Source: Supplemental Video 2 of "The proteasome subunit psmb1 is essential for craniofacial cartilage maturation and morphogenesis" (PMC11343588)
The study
The authors use zebrafish carrying psmb1 hi2939, a retroviral insertion in the first intron of a 20S proteasome subunit gene, and examine the cartilage, tendon and muscle of the developing head.

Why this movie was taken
It follows the craniofacial muscles live in double-reporter fish. myf5:EGFP (green) reports expression of myf5, a muscle transcription factor gene; mylz2:mCherry (magenta) reports a myosin light chain gene of differentiating muscle; overlap looks white. Three panels, labelled in the frames, show the genotypes side by side: psmb1+/+ (wild type, left), psmb1+/- (heterozygous, middle) and psmb1-/- (mutant, right). Spinning disk confocal imaging of agarose-embedded larvae, one image per hour, from 55 to 70 hours post fertilisation. Many frames in the file are repeats. Each panel has a scale bar, but its value is not legible here; the viewing angle is not stated.

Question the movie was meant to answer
How do the craniofacial muscles develop over this period in each psmb1 genotype, and do the genotypes differ?

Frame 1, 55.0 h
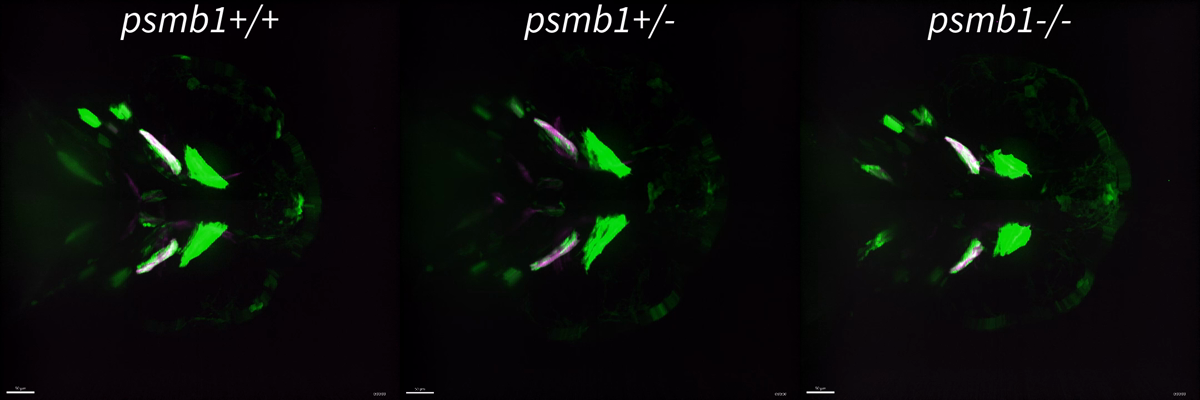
The forming head muscles are paired, and each builds fibres as myoblasts leave the progenitor state, elongate, commonly fuse and assemble contractile proteins. In the zebrafish head, these fibres attach through tendons to cartilage, largely neural crest-derived, and will move the jaw and gill arches. Myf5:EGFP marks cells that express, or recently expressed, the myogenic regulator, since GFP outlasts transcription; mylz2:mCherry marks entry into fast-muscle differentiation. Psmb1 is a structural β subunit of the 20S proteasome, so its loss should impair protein turnover and could disturb muscle directly or through tendon and cartilage.

At 55 h the muscles are at different stages. In all three fish, one narrow oblique pair already carries both reporters, while the broad pair ahead of it is strongly myf5:EGFP-positive with little visible mCherry, probably because it differentiates later, though GFP saturates here and could mask weak mCherry. Wild type and heterozygote also have faint mCherry-positive strands converging on the midline behind short mixed bundles. This layout fits a ventral view of the interhyals meeting the intermandibularis posterior muscles, whose tips connect at about 55 h in other fish (PMC5739505). In the mutant only a trace of one such strand shows. The mutant has specified its main muscles, but its broad pair is about a quarter to a third shorter, blunter and more ragged, suggesting delayed or disturbed elongation or attachment. With one fish per genotype, individual staging or tilt could contribute. I leave the narrow and broad pairs unnamed.

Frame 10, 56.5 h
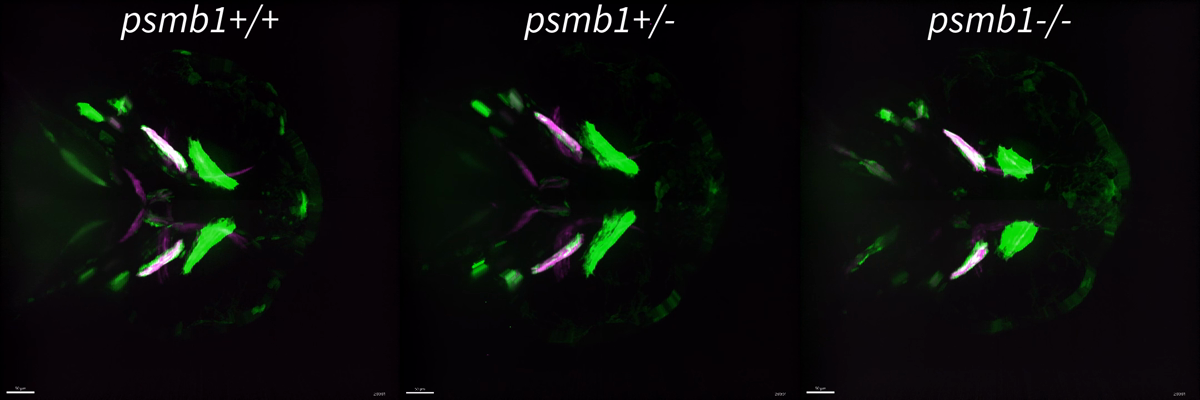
The control broad muscles make their fastest extension now. In wild type and heterozygote they lengthen by about 14 to 19 percent in two imaging steps, at both ends, while the mutant's broad pair does not lengthen measurably. Young fibres are probably elongating toward their attachment sites, and this early phase is what the mutant misses.

Differentiation advances too as mylz2:mCherry accumulates, though mCherry's folding delay means the signal trails transcription. In wild type and heterozygote, the interhyal-like midline strands become clearer, and the heterozygote's narrow pair shifts toward mCherry, with fine mCherry-positive fibres beside it. These midline strands carry little myf5:EGFP, so their cells may have passed through an earlier myf5 phase or relied more on another myogenic factor such as Myod. Much of the gain comes in the first step, so a small focus shift may contribute.

The mutant can still activate mylz2: its narrow pair gains mCherry and lengthens, and faint strands between this pair and the broad one become clearer. Its matching midline strands are only traces, with roughly a tenth of the control signal. This favours a local delay or defect in muscle assembly over a general block to differentiation.

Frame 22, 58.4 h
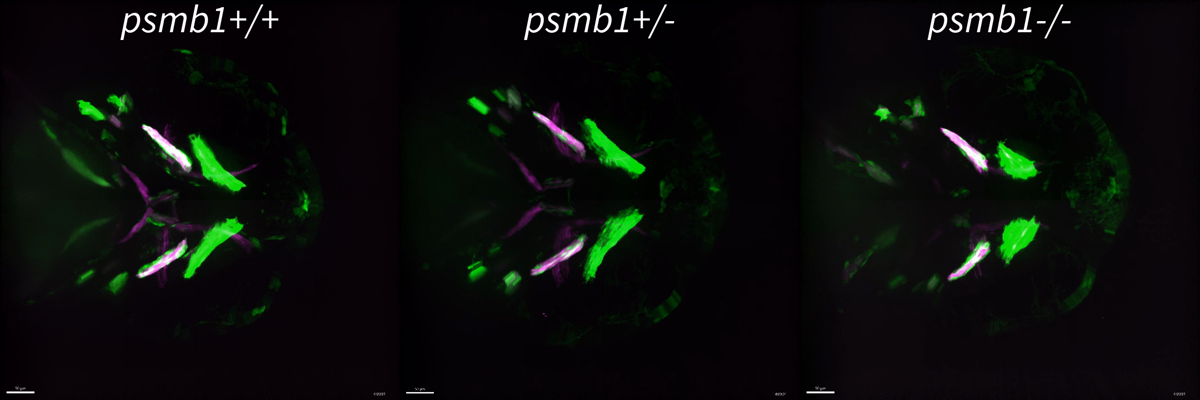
The control broad muscles are still elongating and have not visibly switched on mylz2. In wild type, both members of the pair lengthen by 12 to 15 percent, more than the neighbouring narrow pair, extending at both ends; the heterozygote gains 8 to 10 percent. Their myf5:EGFP shows lengthwise striations and uneven, finger-like ends, suggesting that aligned myocytes or young fibres are extending toward attachment sites, perhaps with new cells fusing at the tips.

In wild type, the short bundles beside the midline, probably the intermandibularis posterior, look slightly less myf5:EGFP-rich and more mCherry-positive, as expected if they are maturing. The heterozygote's thin mCherry-positive fibres are also a little clearer, including one emerging beyond a broad muscle.

The mutant's broad pair now begins to elongate as well, by about 15 percent, tapering slightly while remaining stubby. Its proportional growth matches the controls, but from a shorter start and about two hours later, so the absolute difference does not close. Faint mCherry-positive interhyal-like strands can just be made out on both sides of its midline, and its narrow pair keeps both reporters. This looks more like delayed elongation than a failure to elongate.

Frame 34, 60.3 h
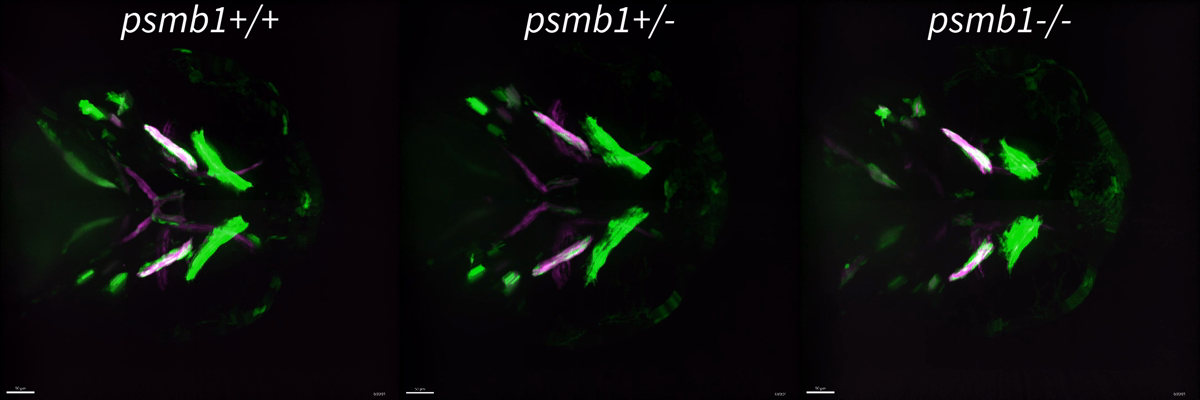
The muscles keep lengthening while the tissue at the ventral midline or jaw probably grows forward. In wild type, the front ends of the broad pair and the midline junction of the mCherry-positive strands move forward together by about 10 to 13 µm, while the broad muscles' rear ends extend outward roughly half as far. The heterozygote behaves similarly. Whole-fish drift would not lengthen a muscle at both ends, so the young fibres may be extending, pulled along by growing cartilage, or both; the cartilage is unlabelled. The wild type's left and right interhyal-like strands now meet at the midline, as reported before 60 h in other fish (PMC5739505). In the heterozygote, they remain some 15 to 20 µm apart.

The mutant's broad pair also lengthens, one side by about 4 percent and the other by 14, against 5 to 7 percent in controls, with its ends becoming more pointed and frayed. Loose-looking fibre ends could mean poor tendon anchorage or uneven fibre growth.

Differentiation shows no new step in the larger muscles. The broad pairs still lack obvious mylz2:mCherry and the narrow pairs keep both reporters. The mutant's midline strands are still faint but grow longer toward the midline.

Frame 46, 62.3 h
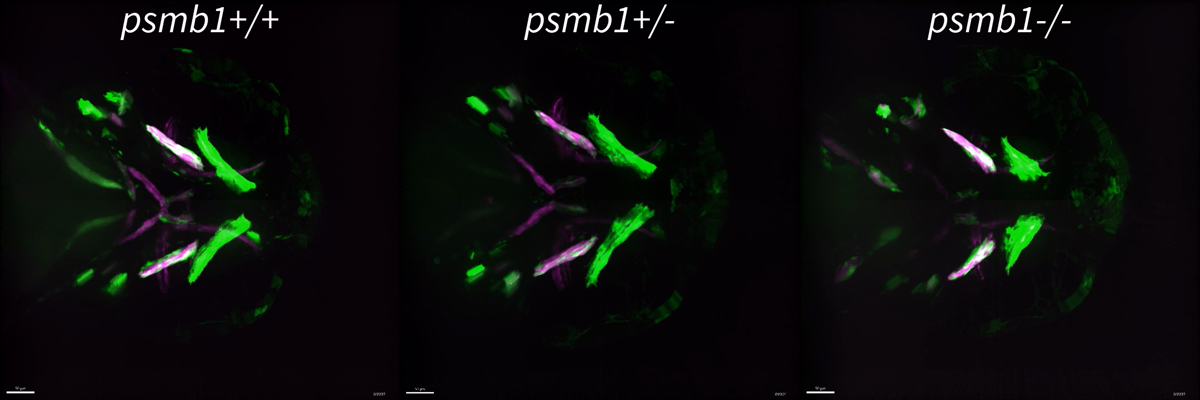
The narrow, already differentiated muscles keep lengthening, mostly at their front ends. In wild type and heterozygote, their front tips advance at each hourly step, about 5 µm per hour, while the rear ends barely move. The heterozygote's midline strand tips and broad-muscle tips also creep forward. This shared direction fits young fibres extending along with, or being drawn out by, forward growth of the unlabelled jaw tissue. Behind the wild-type junction a second pair of mCherry-positive strands, probably the hyohyals, becomes clearer as it extends toward the midline.

The mutant's narrow pair lengthens a little as well, keeping both reporters, so fibre growth continues without psmb1. Its broad muscles lengthen by about 6 and 14 percent, faster than most of the control broad muscles, which are slowing. One pushes a pointed front corner toward the midline and becomes roughly triangular, while its partner changes less. The fibres are probably extending unevenly rather than as one aligned bundle, as might happen if few of them find firm tendon anchorage, though disordered fibre assembly or slight tilt could look similar. Its faint interhyal-like strands also strengthen slightly and reach nearer the midline.

The broad pairs still show no clear mylz2:mCherry in any genotype, so growth in length is running ahead of visible activation of this fast-muscle reporter.

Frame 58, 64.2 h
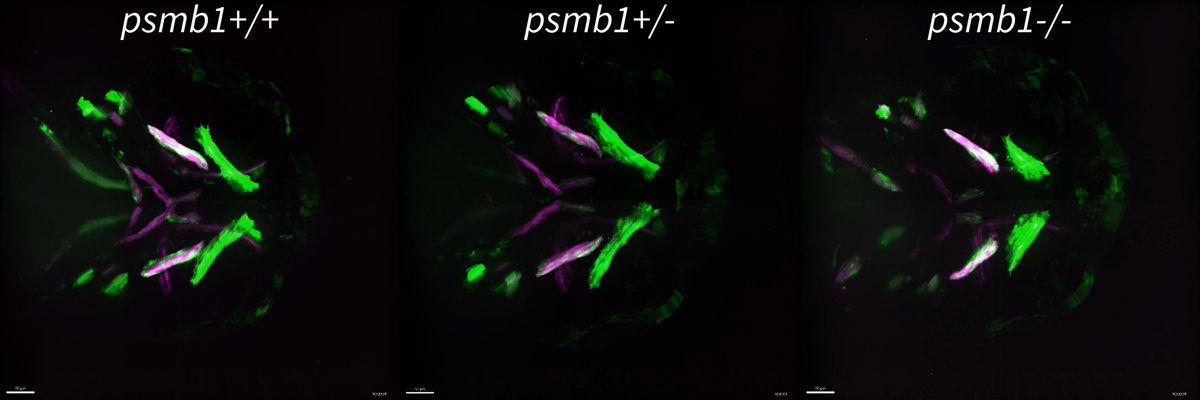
The mutant's delayed midline muscles differentiate further. The mylz2:mCherry-positive strands beside its midline, very faint until now, roughly double in strength on the clearer side, and their inner tips come within about 10 µm of the short mixed bundles ahead of them. This resembles the end-to-end joining of interhyal and intermandibularis posterior reported at about 55 h in other fish (PMC5739505), so the mutant runs many hours late. They remain thinner and dimmer than in controls, and left and right stay some 35 to 40 µm apart. This favours delay and poor growth over absence.

In wild type, the narrow pair's front tips still advance. The broad pair now mostly shifts forward as a whole, while muscles further back stay put, so the surrounding jaw tissue is probably growing and carrying it. The hyohyal-like strands behind the midline junction also extend inward until left and right lie about 10 µm apart, one with a myf5:EGFP-rich tip that may contain newly added cells.

The mutant's broad muscles become slimmer, and one also lengthens by about a tenth, while both stay wedge-shaped rather than forming long, parallel bundles. No broad pair clearly shows mCherry.

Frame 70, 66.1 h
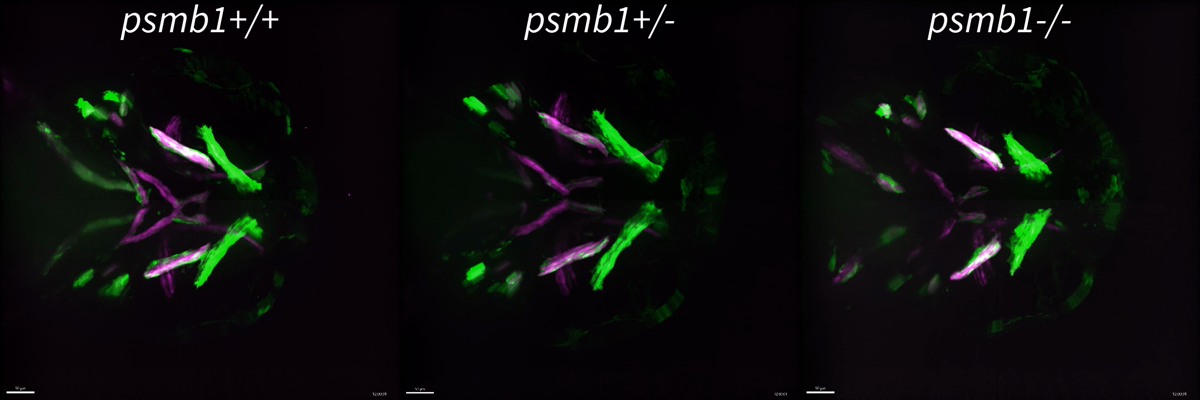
The midline of the wild-type jaw is carrying its muscles forward faster than the flanks. The midline strand junction advances about 12 µm, and so do the inner tips of the hyohyal-like strands behind it, which nearly meet. The crosswise mCherry-positive fibres move less than half as far and the small muscles at the sides barely move. The narrow pair's front tips advance about 10 µm, but its rear ends now follow by 5 to 9 µm, so these differentiated fibres lengthen only 2 to 3 percent and are mostly being carried forward. Advancing, unlabelled cartilage would explain this.

Control broad muscles become slimmer, with fibres more distinctly separated, probably as the bundles stretch and align. They still show no clear mylz2:mCherry.

In the mutant the midline hardly advances, about 2 µm, yet differentiation proceeds there: mCherry in its interhyal-like strand doubles on one side and rises on the other. Late differentiation is therefore advancing faster than midline growth, which may reflect stalled cartilage or tendon. Its narrow pair lengthens slightly at the front. Its broad muscles remain short and wedge-shaped, but one lengthens by a tenth and the other by about 3 percent, while wild-type length has nearly levelled off, so the gap narrows a little.

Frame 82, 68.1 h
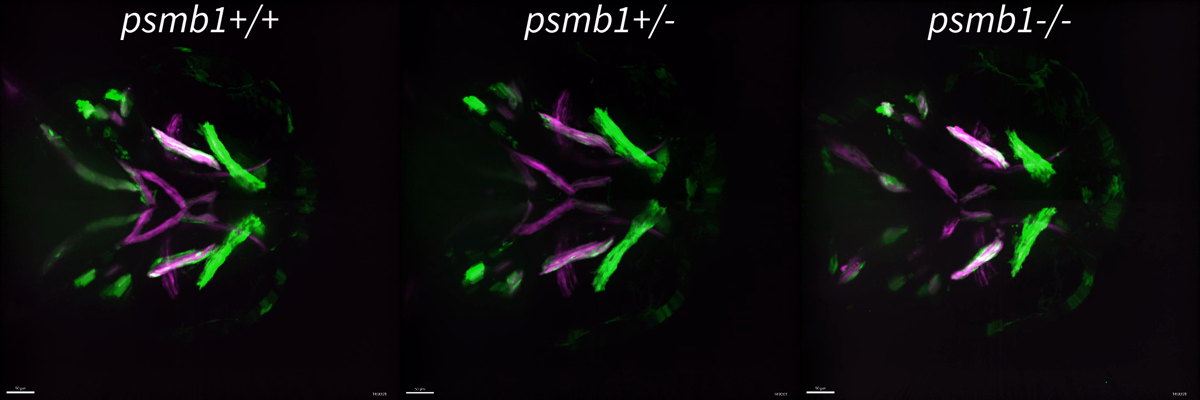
Differentiation is now the main change, as mylz2:mCherry builds up in the midline muscles of all three fish. The mutant's midline strands brighten on both sides, about doubling on the clearer side while controls gain more modestly, and the short pair just ahead of them shifts from mixed myf5:EGFP and mCherry toward mCherry. This fits cells leaving the myf5-expressing state and making fast-muscle proteins, with residual GFP fading or being diluted. These muscles are therefore late but still progressing without psmb1, although they remain shorter and more broken than in controls.

The mutant's narrow pair lengthens a little more, mainly at the front, and its broad muscles lengthen by about 3 and 7 percent and slim slightly, so their fibres may be aligning better. They stay short with ragged ends. Round bodies now appear around its muscles. A few carry myf5:EGFP beside one broad muscle, and others carry mylz2:mCherry, at the front tip of one narrow muscle and on a muscle further back. They could be detached cells or fragments of failing fibres; the EGFP-positive ones could also be unincorporated myoblasts.

Control muscles change little in shape. A weak mCherry-channel signal rises within the broad pairs of all three fish, which could be the first mylz2 expression or bleed-through from intense GFP.

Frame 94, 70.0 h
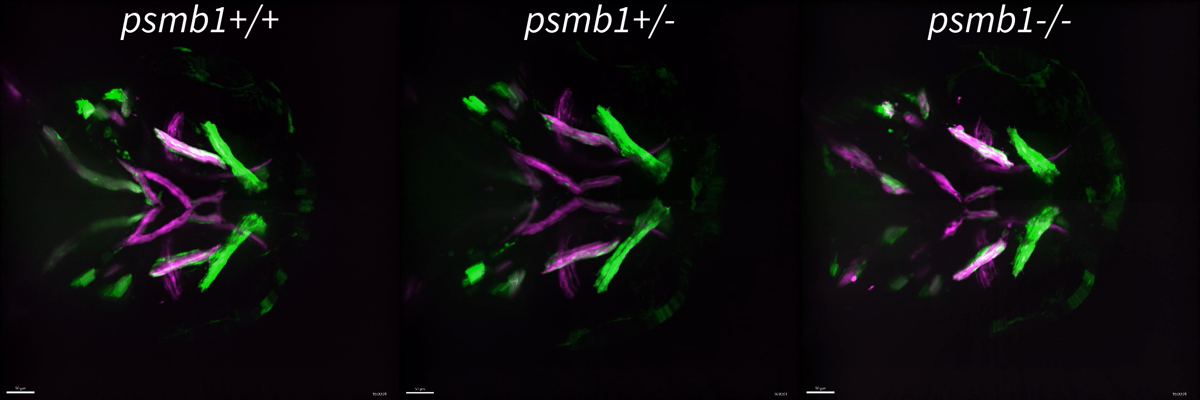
Some of the mutant's differentiated fibres may now be losing integrity. Round mylz2:mCherry-positive bodies collect at the rear end of one narrow muscle, one similar body then lies well away from it, and others sit on or beside a muscle further back. Because they carry the differentiation reporter, they are probably pieces of fibre or rounded-up, detached muscle cells rather than unincorporated myoblasts. Poor anchorage or proteotoxic stress could cause this, but wild type also has a few tiny specks, and no cell death marker is present.

Differentiation still advances: mCherry rises by about half in the mutant's clearer midline strand, though its partner remains a short, beaded stub and left and right still do not meet. The mutant's muscles further back also brighten. In wild type, the long rear muscle, probably the sternohyoideus, already carried weak mCherry and continues its gradual gain. The hyohyal-like strands now meet at the wild-type midline and nearly do in the heterozygote, while the mutant has no such pair reaching it.

Broad pairs barely change in length; their mCherry-channel signal creeps up further but stays weak. By the last frame the heterozygote largely resembles wild type, with thinner hyohyal-like strands, while the mutant has specified and differentiated muscles that remain short and ragged.

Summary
Head myoblasts become elongated fibres that anchor through tendons to growing cartilage. Myf5:EGFP reports current or recent myogenic gene expression; mylz2:mCherry reports fast-muscle differentiation. The frames' clock runs from 0 to 16 h, so times here are elapsed. At the start the narrow oblique pair already carries both reporters, while the broad pair is rich in myf5:EGFP. In wild type and heterozygote, the broad muscles lengthen fastest in the first 4 h, from about 100 to 130 µm, and level off near 150 µm. The midline pattern fits a ventral view: interhyal-like strands gain mCherry, and their wild-type midline junction moves forward 5 to 6 µm per hour, consistent with growth of unlabelled jaw tissue. Hyohyal-like strands then reach the wild-type midline.

The mutant specifies the same main muscles, and its narrow pair differentiates. Its broad pair starts near 73 µm, does not extend in the first 2 h, then lengthens to about 100 and 130 µm. The gap from wild type widens, then narrows. Its midline strands are traces at first, faint on both sides by 4 h, and strengthen from 8 h onward. Their tips advance only about 2 µm per hour in the last 6 h. Round mCherry-positive bodies appear by 14 h and increase by 16 h.

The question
The movie answers this partly. Wild-type and heterozygous muscles develop broadly alike, though the heterozygote's left and right interhyal-like strands stay apart and its hyohyal-like strands are thinner. The homozygous mutant differs: its broad pair elongates late and stays shorter, its midline muscles differentiate many hours late and do not join across the midline, and no hyohyal-like pair reaches it. Specification and mylz2 activation still occur, so the defect lies mainly in the timing, growth or organisation of muscle. One fish per genotype cannot exclude individual variation, and the early end leaves delay and permanent defect unresolved. Tendon and cartilage are unlabelled here. Companion movies of other fish show less forward growth of the mutant's hyoid-arch cartilage and weaker tendon and cartilage reporters, so the primary tissue remains unknown.

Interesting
1. The broad pair does most of its elongation without clear mylz2:mCherry in any genotype. Elongation may be uncoupled from this fast-muscle programme, or the muscle may use other myosin genes. A weak mCherry-channel rise in all three fish after about 10 h may be late activation or bleed-through. I am fairly sure of the order, though saturated EGFP could mask weak mCherry. Quantify separate channels, stain for myosins and image later.

2. Mutant muscles are unequally affected: the narrow pair is relatively preserved, while broad and midline muscles lag. Late-forming muscles may suffer more as maternal proteasome supplies run down, or their attachment sites may be worse; the slow midline advance favours the second. The pattern is moderately secure, the cause a guess. Measure proteasome activity over time, label muscle with tendon and cartilage in the same fish, and restore psmb1 in muscle or neural crest alone.

3. Round mCherry-positive bodies gather around some mutant muscles near the end. Fibres may be detaching or fragmenting from weak anchorage or proteotoxic stress. Confidence is low, since wild type has a few specks. Image faster with membrane and cell-death markers, and test whether paralysis reduces them.

